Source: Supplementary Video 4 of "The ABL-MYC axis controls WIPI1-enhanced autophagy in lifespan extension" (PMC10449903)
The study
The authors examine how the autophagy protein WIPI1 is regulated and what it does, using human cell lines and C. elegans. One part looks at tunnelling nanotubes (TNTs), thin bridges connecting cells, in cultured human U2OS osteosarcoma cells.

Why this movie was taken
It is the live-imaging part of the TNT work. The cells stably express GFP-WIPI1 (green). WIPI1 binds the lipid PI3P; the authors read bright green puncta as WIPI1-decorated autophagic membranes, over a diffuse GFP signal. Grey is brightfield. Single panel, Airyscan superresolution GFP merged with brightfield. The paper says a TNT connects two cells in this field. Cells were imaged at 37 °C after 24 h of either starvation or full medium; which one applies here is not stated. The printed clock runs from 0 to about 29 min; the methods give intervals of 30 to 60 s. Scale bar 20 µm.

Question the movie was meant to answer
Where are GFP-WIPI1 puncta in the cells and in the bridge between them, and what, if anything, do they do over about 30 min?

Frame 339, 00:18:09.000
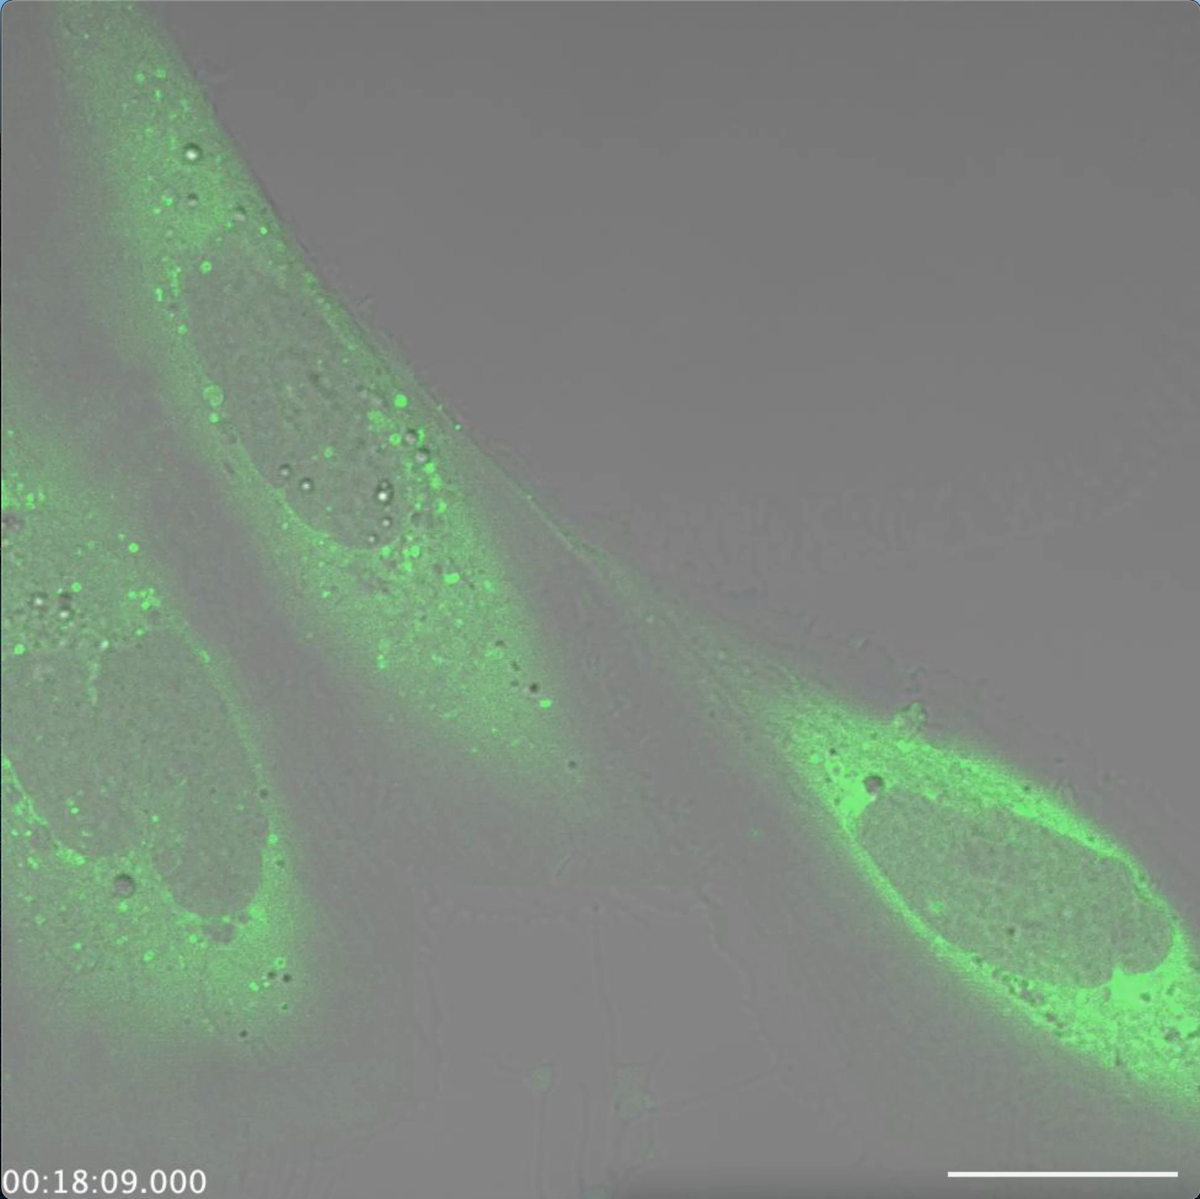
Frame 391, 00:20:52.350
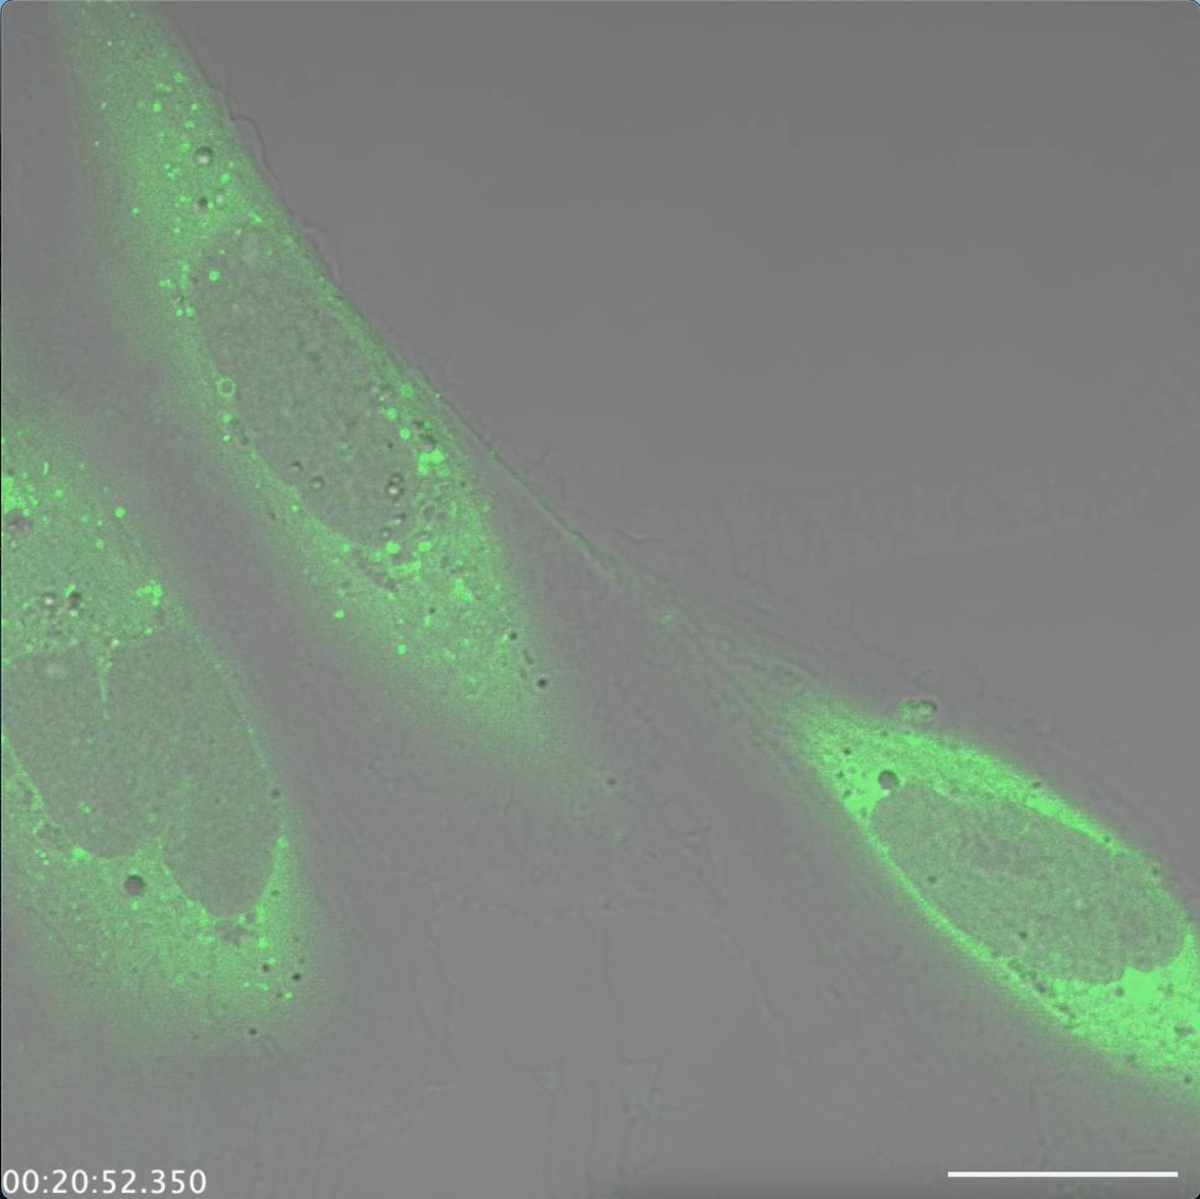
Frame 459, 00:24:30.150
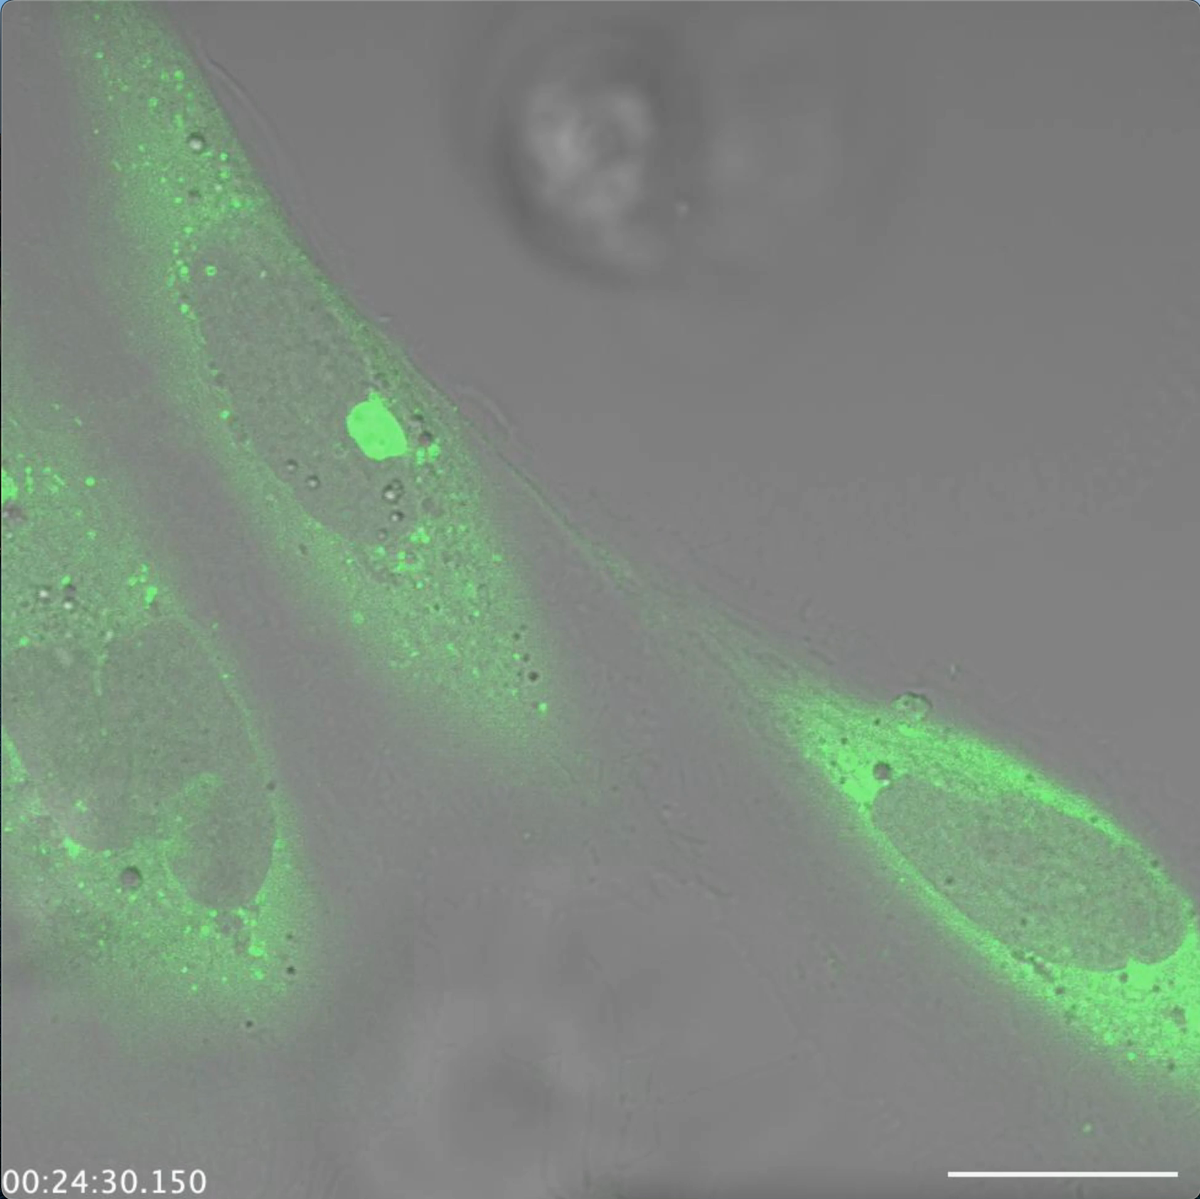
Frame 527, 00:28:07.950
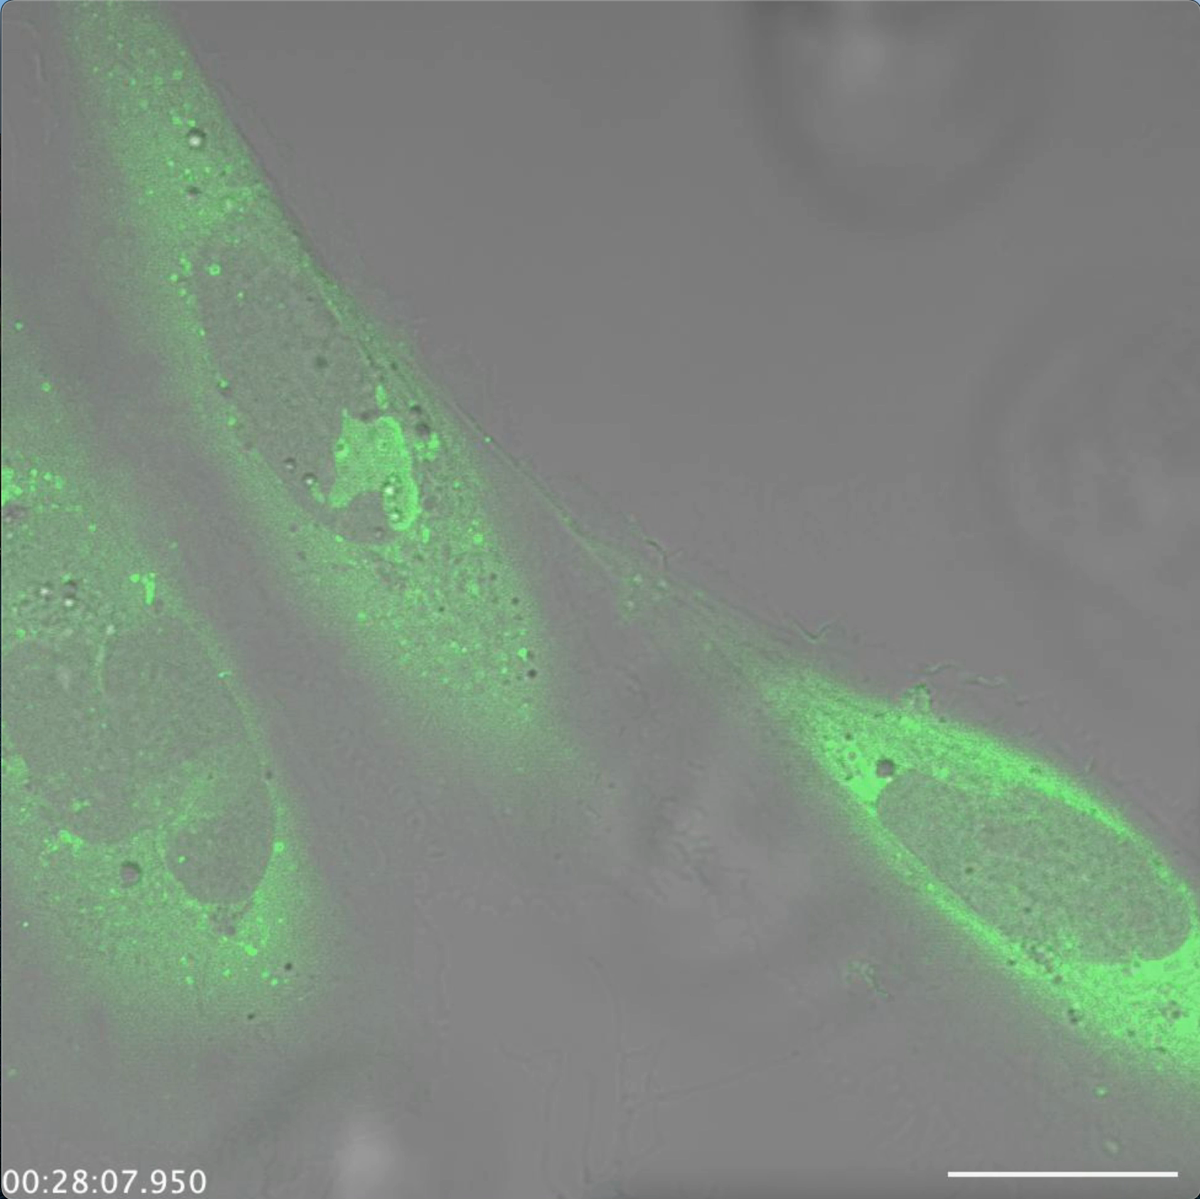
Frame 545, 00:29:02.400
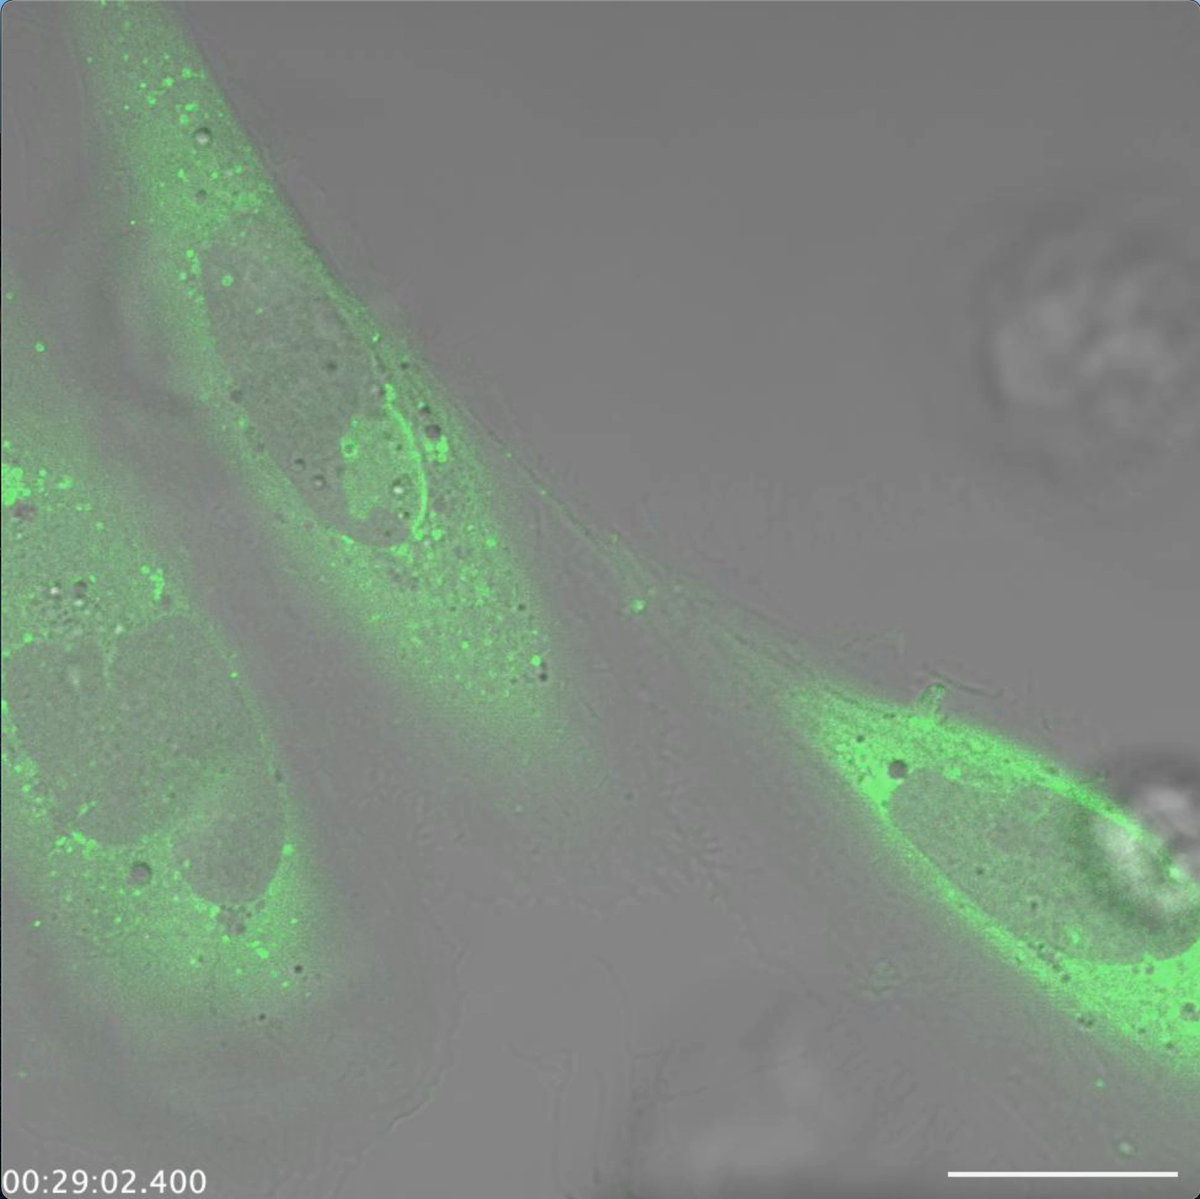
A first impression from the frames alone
A giant WIPI1 accumulation forms within minutes, spreads into a lobed sheet and ends as a long arc on the nuclear margin. Seen: beads at this flank give way to an intense body by about 23:35. It enlarges to several micrometres by 24:30, becomes irregular by 25:24, spreads into a dimmer lobed patch by 26:19-28:07, and is mostly reduced to a bright arc at 29:02. Known: omegasomes and phagophores are typically about 1 µm, so this does not fit a single ordinary autophagosome. Inference: one large membrane sheet (ER or nuclear-envelope associated, or a collapsed endosomal compartment) may gain and then lose PI3P and WIPI1 as a unit. A different possibility is that bright membrane lining a nuclear dent rotates through the optical section. The background mentions nothing of this size.

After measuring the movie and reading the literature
Large WIPI1 plate flashes beside the nucleus
In one living human cell a green-tagged autophagy protein gathers within about two minutes into a bright plate several micrometres wide at the edge of the nucleus and then spreads and dims; a neighbouring cell makes a similar plate that simply fades, and both look like oversized versions of perinuclear structures the authors already describe.

What cannot be tested comes first: there is one optical plane, one fluorophore and no inhibitor in this field, so total WIPI1, membrane identity and PI3P dependence are open.

What is seen is real. The movie holds about 33 exposures 54.45 s apart. Between 22.7 and 24.5 min a bead cluster at the nuclear flank of the upper cell gives way to a plate about 8 x 5 µm; by 26.3 min it is a lobed patch of 37 µm², and at 29.0 min a 16 µm arc lies on the nuclear margin with a dim patch attached. Display clipping affects 54-68% of its pixels at the peak, but the authors' tracking movie shows the same object with little clipping. Nuclear background and bead contrast show no step at onset, which excludes a gross focus jump but not local rotation.

The full sequence occurs once, in 1 of 3 cells. A large plate on the nuclear margin occurs in 2 of 3 cells: the lower cell goes from arc at 9.1 min to a roughly 20 µm² plate at 10-11 min and then a fading patch. The two plates do not behave alike. In the upper one, in-plane signal rises about six-fold from the bead stage, then falls about 20% while area doubles, at threshold 25; at threshold 40 it falls by half. The lower one loses most of its signal, 24.7k to 4.1k, and shrinks. A patch over the upper nucleus also fades. I therefore withdraw conserved spreading as a general feature. The first reader's gain and loss of WIPI1 is seen in-plane, clearly in the lower plate; the link to PI3P is untested.

The source paper explains most of the kind. It shows elongated perinuclear GFP-WIPI1 bodies on nuclear edges (Fig 4e, Supplementary Fig 6d), reads one by CLEM as several phagophore-like membranes, calls them omegasome-like, and shows loss after LY294002. Video 1 gives one such body that reshapes and dims. PMC3543385 already lists large elongated perinuclear GFP-WIPI-1 structures in U2OS. Fig 6g and the text on this movie treat only puncta in the nanotube.

My reading is an oversized member of that class against the nuclear envelope (about 0.65). A pre-existing plate turning into the plane is the main rival (about 0.2). What remains new is size, in two plates, and lobed spreading, in one.

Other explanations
(1) An existing plate or groove lining on the nuclear surface turns into the optical plane: about 0.2. For: one plane; arc and plate look like edge and face views of one surface; the lower plate's fading would also fit leaving the plane. Against: the nuclear outline, nearby beads and background show no matching step. Not excluded.
(2) WIPI1 recruited to the outer nuclear membrane or during nuclear-envelope/ER remodelling: about 0.08. For: follows the nuclear margin. Against: no marker; ONM-phagy in PMC10264389 works without autophagosome biogenesis.
(3) Collapsed or fused endolysosomal compartment: about 0.04. For: ring-shaped WIPI1 vesicles and brightfield vesicles nearby. Against: no vesicle of this size seen beforehand.
(4) Cytosol in a nuclear fold: about 0.02. Against: plate mean excess about 129 versus roughly 7-8 grey levels for cytosol over nucleus at those exposures.
(5) Display artefact: about 0.01. Clipping inflates the solid look, but Video 5 shows the same object.
GFP-WIPI1 overexpression enlarging the structures is compatible with the best explanation and not separable here.

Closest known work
Nearest: PMC10449903 (source, opened). Same cell line, same perinuclear site, dynamic GFP-WIPI1 bodies, CLEM, inhibitor sensitivity. Left as new: plate areas of about 20-50 µm² and, in one event, lobed spreading.
PMC3543385 (passages opened): GFP-WIPI-1 in U2OS forms 'large elongated perinuclear', 'lasso-like' and 'large circular' puncta; large categories 31.3% in wild type against 4.4% in R110A with rapamycin; perinuclear structures colocalise with Atg12. Differs: categorised puncta, no time course of plates.
PMC9562894 (passages opened): omegasomes about 1 µm at their largest; DFCP1 in HEK293. Differs: far smaller.
PMC10264389 (passages opened): outer nuclear membrane autophagy after ER stress; the passages returned for a WIPI search showed no WIPI result.
PMC4493456 (passages opened): review; returned passages did not cover these structures.
PMC3399381 and PMC10329651: search openings only, WIPI-1 vesicles around bacteria and DFCP1 in omegasome constriction.

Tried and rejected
- 'Spreads with conserved WIPI1': kept out of the title. Fails at threshold 40 for the upper plate (35.2k to 16.4k) and fails in the lower plate.
- Lower plate at threshold 12: merges with cytosol (area about 45 µm² throughout), not usable.
- Bright line at lower margin of the upper nucleus, 12-17 min: visible by eye, but the tracker did not pick it up, so that measurement failed its own positive control and is not counted.
- 559 frames as time points: only about 33 exposures.
- Main-movie intensity as amount: clipping.
- Video 5 after about 27.2 min: fades to black.
- Automatic large-object list: false objects from the bright right cell, so the right cell's crescent is described by eye only.
- Video 1 in µm: Fig 5c bar length not stated in the legend read.
- Outline in red channel at 23.6-24.5 min as brightfield evidence: may be colour-compression leakage.

